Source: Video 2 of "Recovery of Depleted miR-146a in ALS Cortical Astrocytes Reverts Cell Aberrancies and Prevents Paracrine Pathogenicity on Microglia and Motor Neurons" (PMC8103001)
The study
The authors culture astrocytes from the cerebral cortex of 7-day-old SOD1-G93A mice (carrying a mutant human SOD1 gene linked to ALS) and wild-type mice for 13 days in vitro. They compare untreated cells with mutant cells given pre-miR-146a or the compound vinyl sulfone (VS), and test what the astrocytes do to motor neurons and microglia.

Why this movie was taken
It belongs to the live calcium imaging set. From the order in the text it should be untreated SOD1-G93A astrocytes at baseline, before glutamate is added; the frames carry no label, so this is inferred. Cells are loaded with the calcium dye Fura-2 and perfused with artificial cerebrospinal fluid (40x objective). Pseudocolour gives the 340/380 nm ratio; a higher ratio means higher intracellular calcium. Single panel. Image pairs were taken every 250 ms and the baseline recording lasts 5 min, but the time span of this clip is not stated. No scale bar or clock.

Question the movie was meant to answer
What are the level and behaviour of intracellular calcium in these astrocytes without stimulation?

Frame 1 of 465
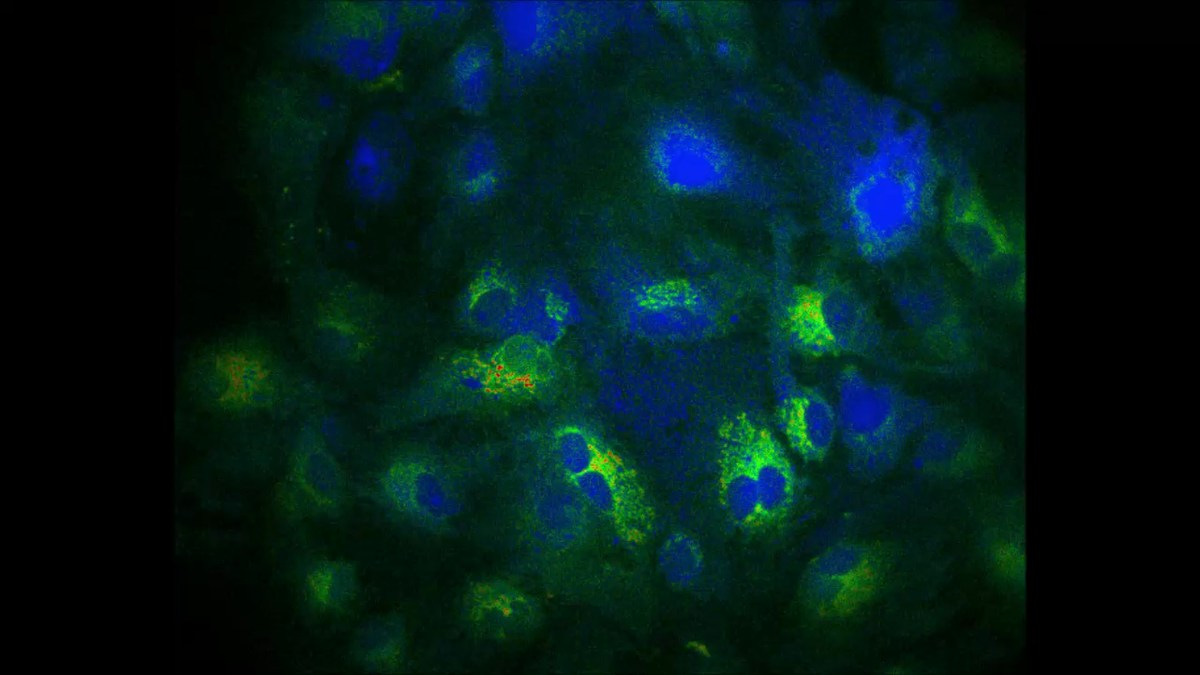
These cultured cortical astrocytes, presumably untreated SOD1-G93A cells, form a patchy sheet of flat, thinly spread cells around thicker perinuclear regions. Astrocytes normally hold cytosolic calcium near 100 nM: plasma-membrane pumps and exchangers expel it, and SERCA pumps load it into the ER. IP3 receptors can release that store, often after metabotropic receptor activation, and store-operated channels refill it. Gap junctions and released ATP can pass a rise to neighbours. The recording asks whether mutant astrocytes keep calcium low and steady unprovoked, or carry a raised level or spontaneous transients, before glutamate tests their response.

At this moment the population is uneven. Several cells have a low Fura-2 ratio throughout, including two large somata with uniformly low centres, while others hold a higher ratio in granular patches beside the nucleus, with a few very high spots. In most of these cells the nucleus stays low, and two cells appear binucleate. Because cytosolic calcium usually equilibrates with the nucleus, this contrast argues against a cell-wide rise. The patches probably mark ER, mitochondria or lysosomes, where trapped Fura-2 would report organelle rather than cytosolic calcium. The exception is the astrocyte with the very high patch, whose round nucleus is moderately raised too, so its cytosol may also be above rest. One frame cannot separate a stable resting pattern from a transient in progress.

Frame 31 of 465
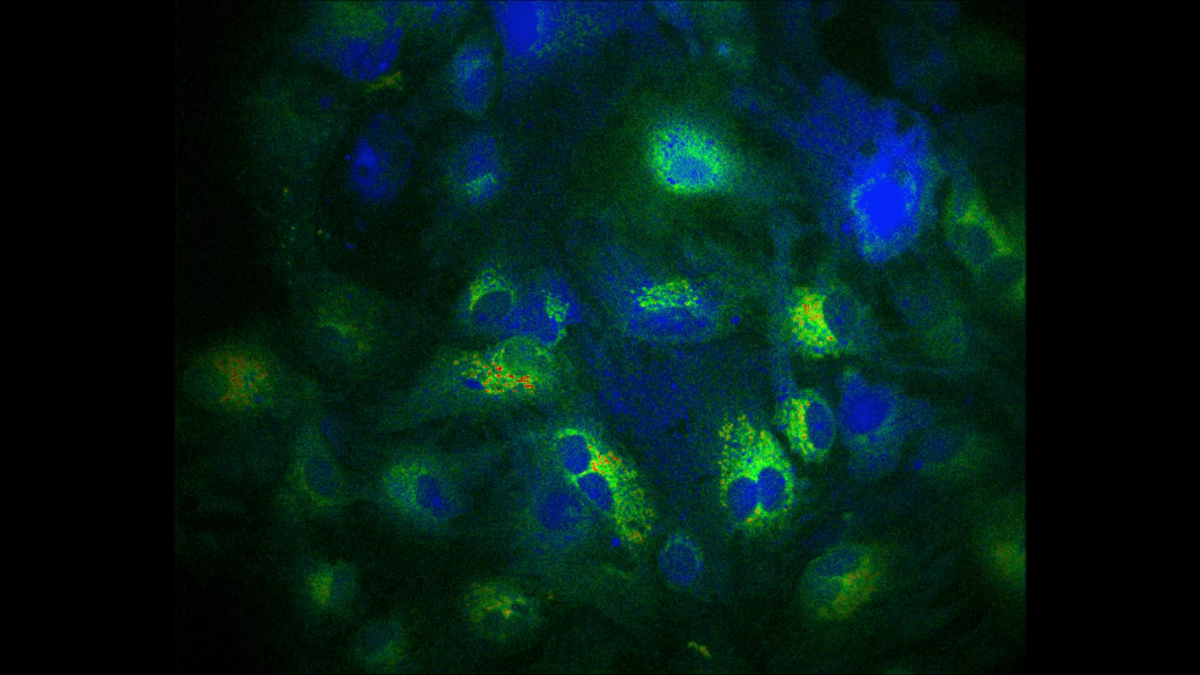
One of the two large, low-calcium astrocytes fires a calcium transient with no visible trigger. Its Fura-2 ratio is low in the first image, high across soma and thin cytoplasm in the next (frame 16), and already lower by frame 31. The nucleus rises with the cytoplasm, though less. This is the cell-wide signature missing earlier. The movie shows a new image only every 15 frames, so the rise took less than one image interval and the true peak is unknown, whereas recovery is still incomplete one interval later: the rise is faster than the recovery. It probably reflects regenerative IP3-receptor release from the ER, with SERCA and plasma-membrane pumps now clearing calcium; calcium entry could start or sustain it, and ratio imaging alone cannot separate the two.

The other large low-calcium cell and most neighbours stay at their earlier levels, so no wave is evident, and any gap-junction or ATP signal was too weak to recruit them. The granular perinuclear patches elsewhere also persist unchanged, which favours a stable resting or compartmentalised-dye pattern over transients in progress.

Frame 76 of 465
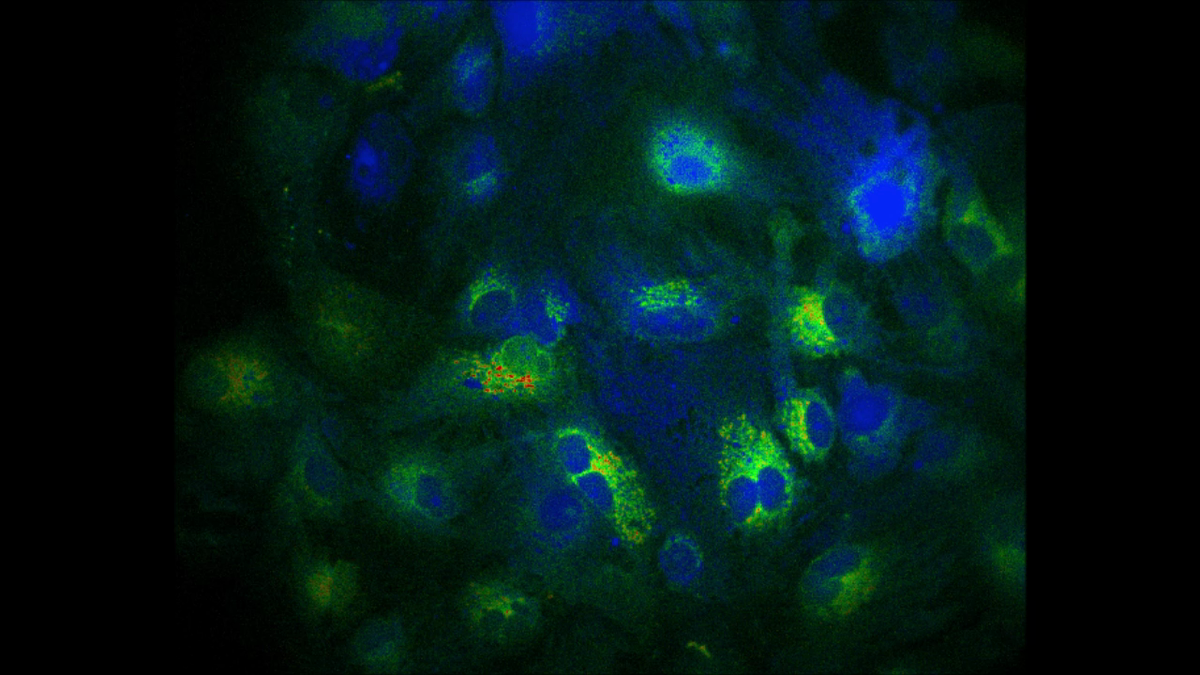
Two astrocytes that had held high perinuclear patches now fire cell-wide transients. The small cell bearing a long, straight process is at its resting pattern at frame 53, very high through cytoplasm and nucleus at frame 61, and near rest by frame 76. Its patch-bearing neighbour across the process rises less at the same time, its nucleus clearly included, and also recovers. Such paired firing suggests coupling by gap junctions or ATP, but the order within the pair is unresolved and coincidence is possible. The low-calcium cell beside them does not join, so any spread is selective. Distant cells are active too: the low-calcium cell beside the elongated binucleate astrocyte at frame 61, and two cells toward the far side of the field at frame 76.

The process brightens near the soma at frame 61 and at its swollen tip by frame 76, as if calcium release travelled outward, although the tip could have fired independently. Both cells' patches return to their former levels, which further supports a standing pattern on which cytosolic transients are superimposed. The first responder is still only slowly declining, so clearance, or continued release or entry, differs widely between these cells.

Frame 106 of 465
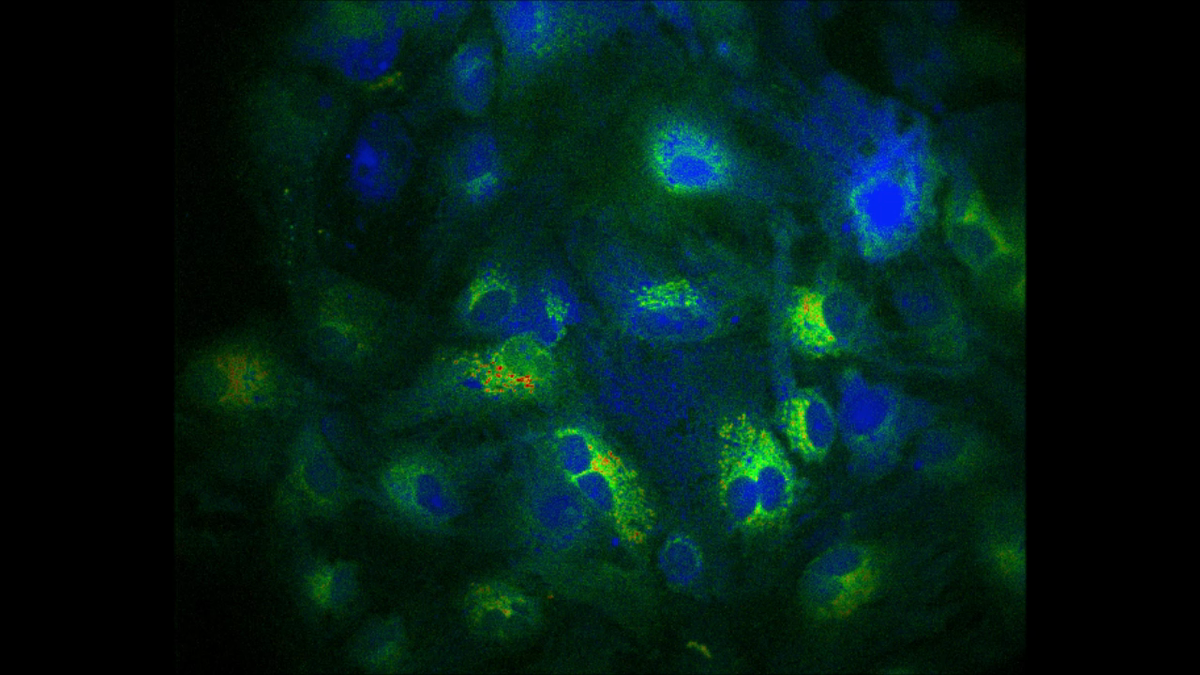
The other large low-calcium astrocyte now fires, and so does a binucleate cell farther off. Both are at rest at frame 81, have a high Fura-2 ratio through cytoplasm and nuclei at frame 91, and are back near rest by frame 106. In the large cell the thin spread cytoplasm rises with the soma, so the whole cell took part. Cells lying between the two do not fire, which argues against a simple travelling wave and fits independent triggering, though sparse coupling cannot be excluded.

A third astrocyte, at the edge of the field, has risen by frame 106, with its cytoplasm higher than its nucleus; a single image cannot say which rose first. Meanwhile, the first responder's nucleus is still drifting down and the swollen process tip has returned to baseline. Transient length is therefore probably set cell by cell, through how long IP3-driven release or calcium entry lasts and how fast SERCA and plasma-membrane pumps clear it. Baseline here means asynchronous spontaneous activity; without wild-type cells, this cannot be attributed to mutant SOD1.

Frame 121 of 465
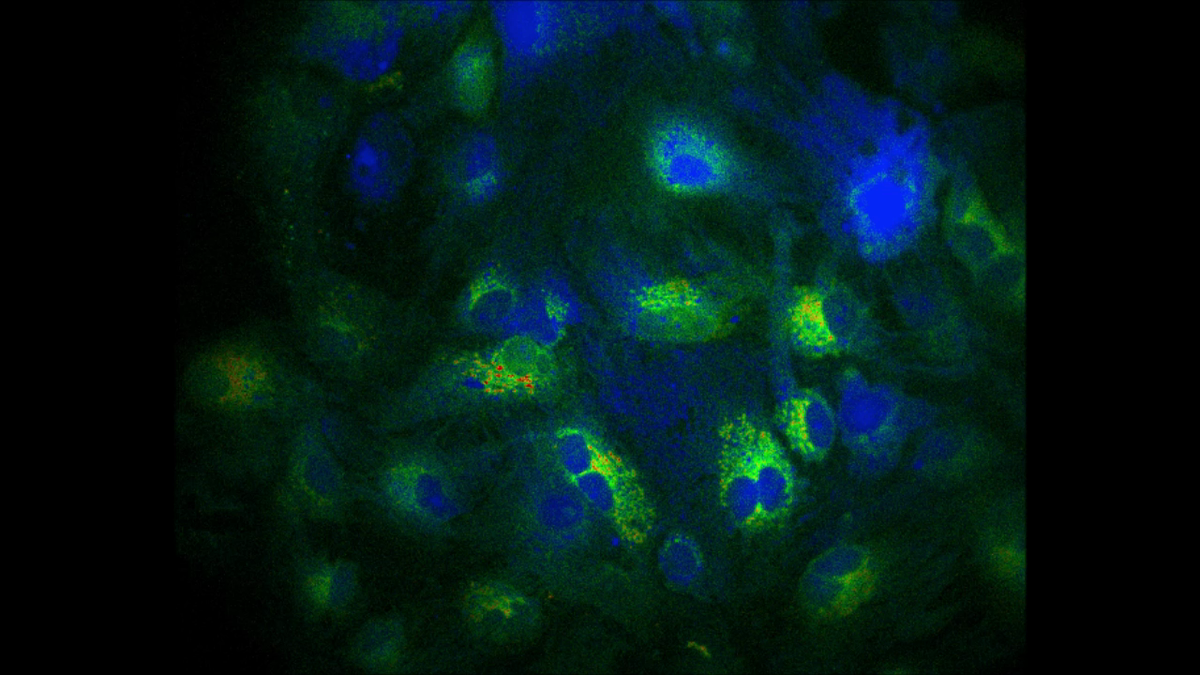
Two more astrocytes are now in spontaneous calcium transients. The central cell keeps its resting pattern, a granular perinuclear patch beside a low nucleus, through frame 111. By frame 121 its Fura-2 ratio is high through nucleus and cytoplasm, highest toward one end, and a few very high spots appear in the patch. The patch probably includes overlapping cytosolic signal, but nearby mitochondria or ER may also be taking up released calcium.

A small oval astrocyte rises over the same interval. The large cell next to it, at the edge of the field, was still high at frame 111 but is low by frame 121. This sequence fits delayed gap-junction or ATP signalling, although other neighbours stay quiet and chance is possible.

The astrocyte with broadly spread cytoplasm is back at its resting pattern. The higher rim round its low nucleus was there before it fired, so it is probably a standing perinuclear signal like the patches, thinner and weaker, rather than calcium still waiting to be cleared.

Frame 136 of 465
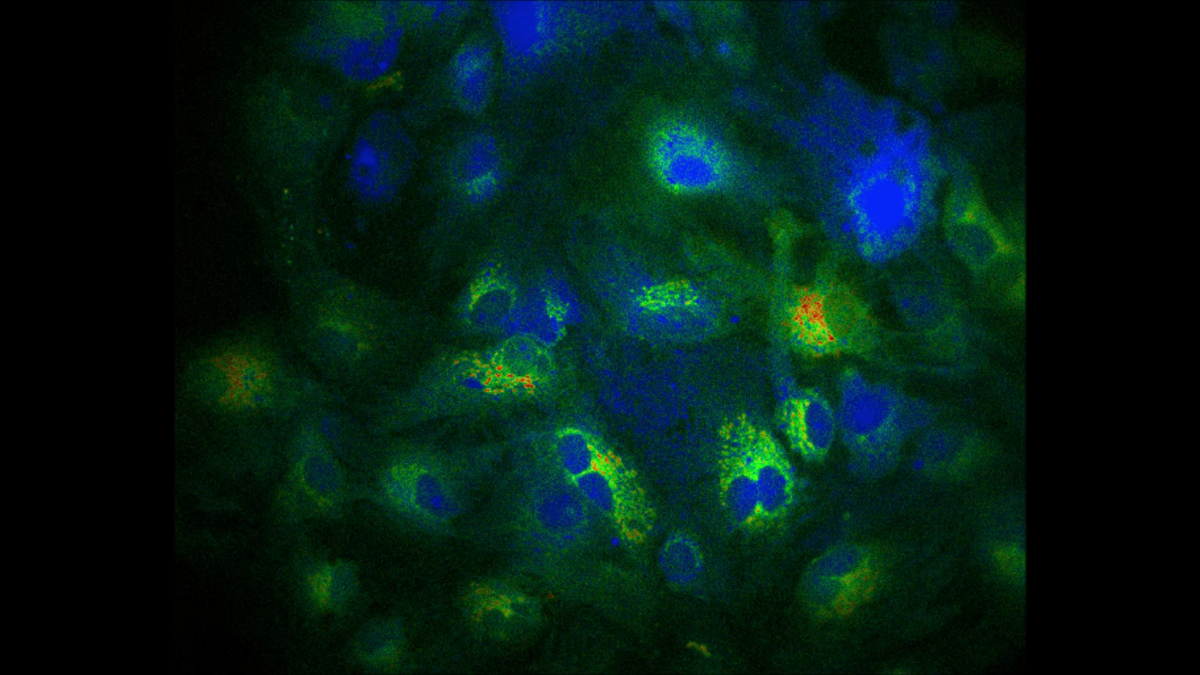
The patch-bearing astrocyte beside the long straight process, which fired modestly together with the small cell at frame 61, now has a second and larger cell-wide transient, so its stores had recovered. At frame 121 its nucleus was near rest; by frame 136 nucleus and cytoplasm are high and much of the patch reads very high. Cytosolic calcium probably adds to the patch signal, with possible uptake by nearby organelles.

The swollen process tip has risen a second time, and the upper shaft less, while the small cell thought to own it keeps a low nucleus. This strengthens the alternative that the tip can fire independently, perhaps after ATP or gap-junction input from the firing neighbour; that neighbour's thin cytoplasm overlapping the process could also explain it.

The central and small oval astrocytes have largely recovered. The central cell's very high spots have mostly gone while its patch remains, so any organelle load was brief. It fired before this second event, but low-calcium cells nearby stay quiet, so spread is unproven.

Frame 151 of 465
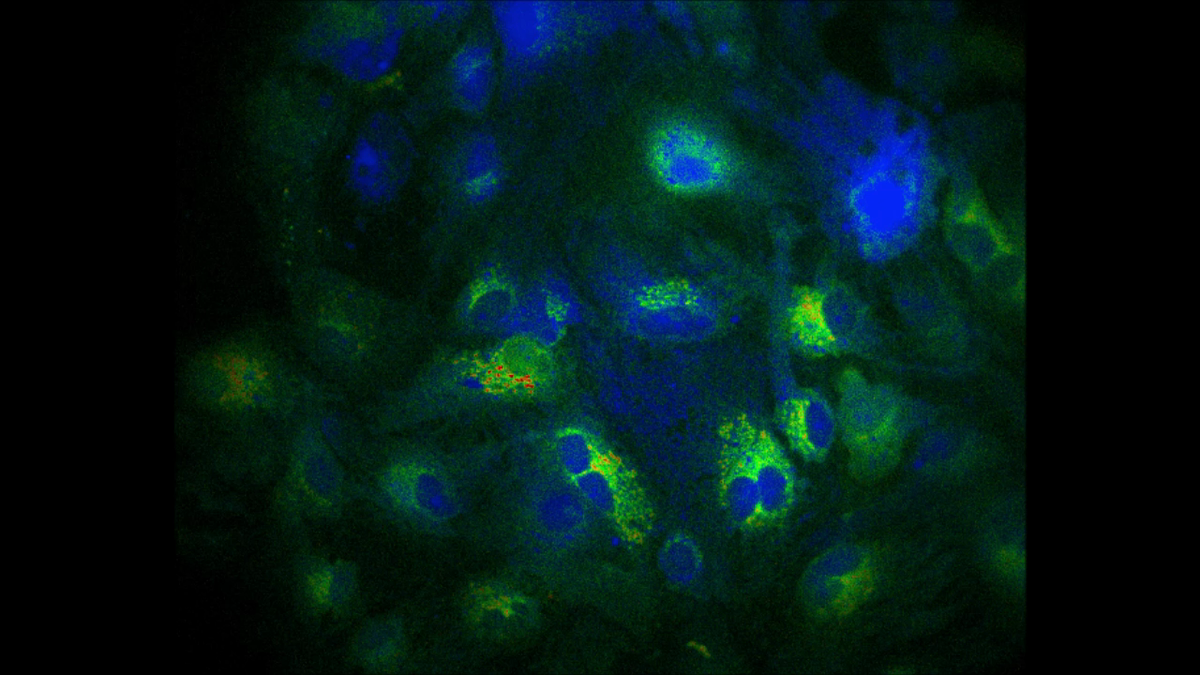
The low-calcium astrocyte beside the small process-bearing cell, which stayed out of that cell's earlier paired firing, now fires. Its soma and nucleus are low at frame 139; by frame 151 nucleus and cytoplasm are high, probably through IP3-receptor release that spread through the cell. Its pointed end, facing the patch-bearing responder, has had a higher ratio than the soma since the start, so it does not mark a clear initiation site. Position and timing, just after that neighbour's transient, fit gap-junction or ATP input, though the small cell next to both stays at rest and coincidence remains possible.

The patch-bearing responder is still high at frame 139 but has a low nucleus by frame 151, with few very high spots left. The swollen process tip falls with it, which favours neighbour input or overlapping cytoplasm over independent firing.

Farther off, the astrocyte with a very high standing patch raises its round nucleus further. That nucleus was already moderately raised in several earlier frames, so this cell's cytosolic calcium has been fluctuating all along.

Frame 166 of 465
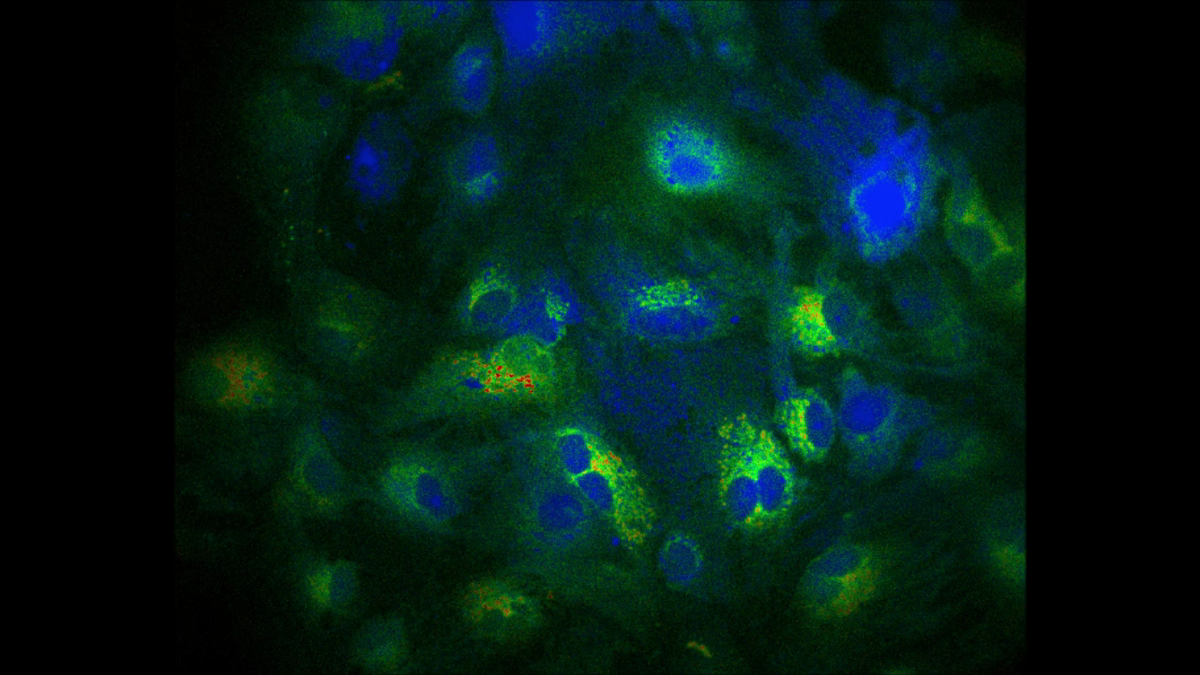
The low-calcium astrocyte beside the small process-bearing cell has almost finished its transient. By frame 166 its nucleus is low again and most of its cytoplasm is near rest, so SERCA and plasma-membrane pumps have outpaced release or entry within one image interval, about 15 frames. The first responder has taken far longer, and its nucleus and perinuclear cytoplasm have even edged up again since frame 136, as if release or entry resumed during its long tail. Recovery therefore appears to be set cell by cell.

The pointed end of the low-calcium cell has fallen back too. It keeps a higher Fura-2 ratio than the nucleus, as it did before firing, which points to a standing local difference rather than continuing release. The small cell alongside stays at rest throughout, so this transient visibly recruited neither it nor the patch-bearing neighbour.

The farther astrocyte with the very high patch keeps a raised nucleus, showing a more sustained cytosolic transient. The other standing patches persist.

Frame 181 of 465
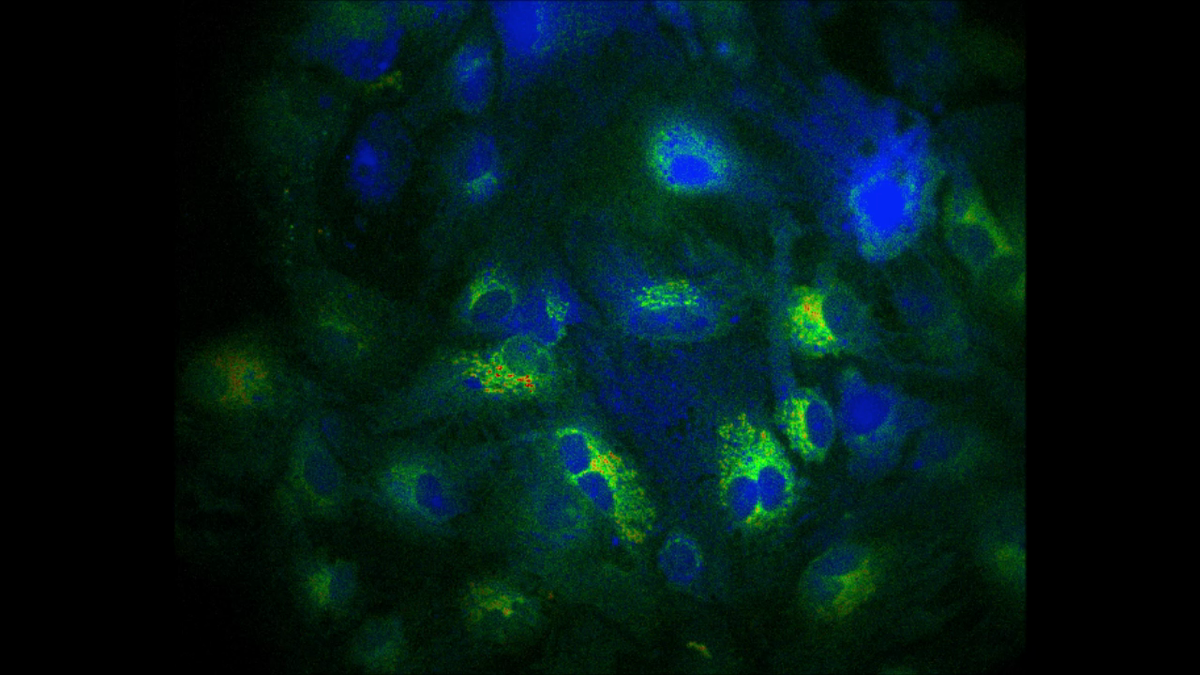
The first responder's nucleus has finally come down close to its low starting Fura-2 ratio, about 165 frames after its rise began, while its perinuclear cytoplasm stays moderately raised. So long a tail suggests that release or calcium entry kept opposing clearance, although weak SERCA or plasma-membrane pumping could also explain it. The astrocyte with the very high patch recovers too: its nucleus is still raised at frame 171 but clearly lower by frame 181, and its thin cytoplasm falls with it. Its patch keeps only some very high spots, so part of that signal probably came from the cytosolic transient.

The low-calcium cell beside the elongated, binucleate astrocyte fires again, having fired at frame 61. Its nucleus is low at frame 171 and raised along with its cytoplasm by frame 181, while both neighbouring nuclei stay low, so that neighbour was not visibly recruited.

The recovering low-calcium cell is fully at rest, its pointed end back at the same modestly higher ratio it had before firing.

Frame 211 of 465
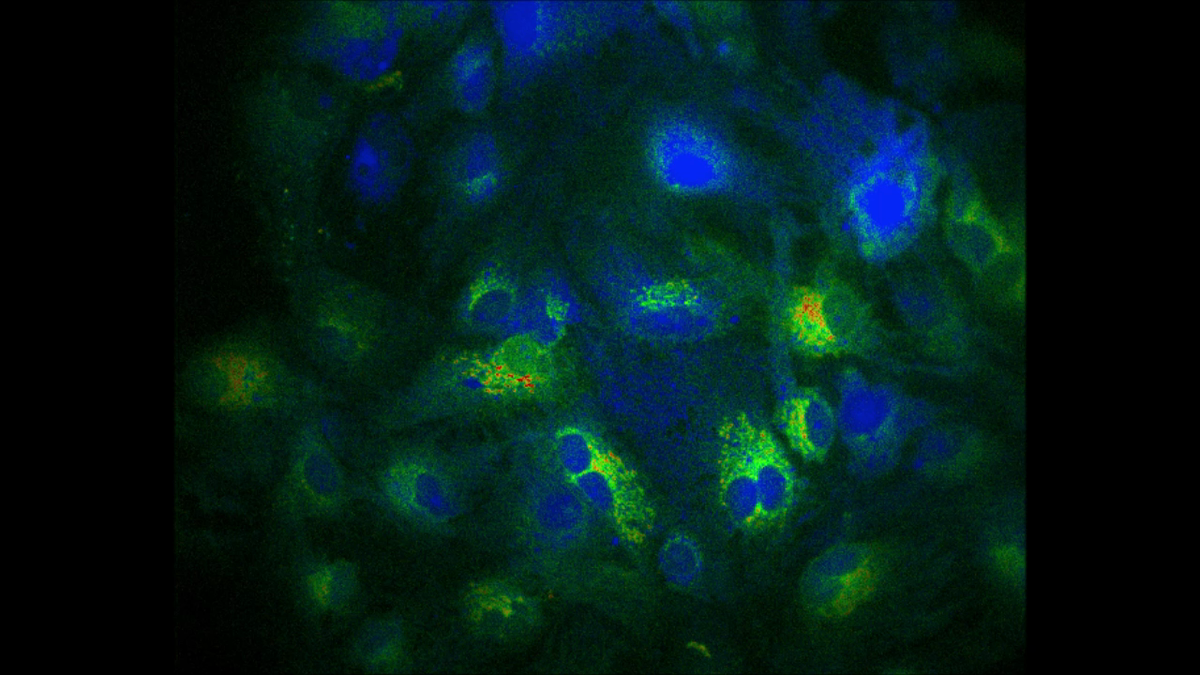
The patch-bearing responder beside the long process begins a third calcium transient and the farther astrocyte with the very high patch another of its own, so both cells' stores keep recovering enough to release again. The patch-bearing cell is at rest through frame 201. By frame 211 its nucleus and thin cytoplasm have a modestly higher Fura-2 ratio and its patch has more very high spots. The farther cell's nucleus is low at frames 196 and 201, raised again by frame 211. Store-operated entry and SERCA probably refilled the ER between events.

Thin cytoplasm across the process from the first cell also rises, as part of that cell or a flat neighbour. The swollen tip has not followed, which gives no support to reliable neighbour input. The two repeat responders lie apart with quiet cells between them, so coincidence is as plausible as coupling.

The low-calcium cell beside the elongated, binucleate astrocyte is back at rest by frame 196, a brief transient. The first responder's perinuclear cytoplasm keeps falling, and its nucleus has now fully returned to its starting level.

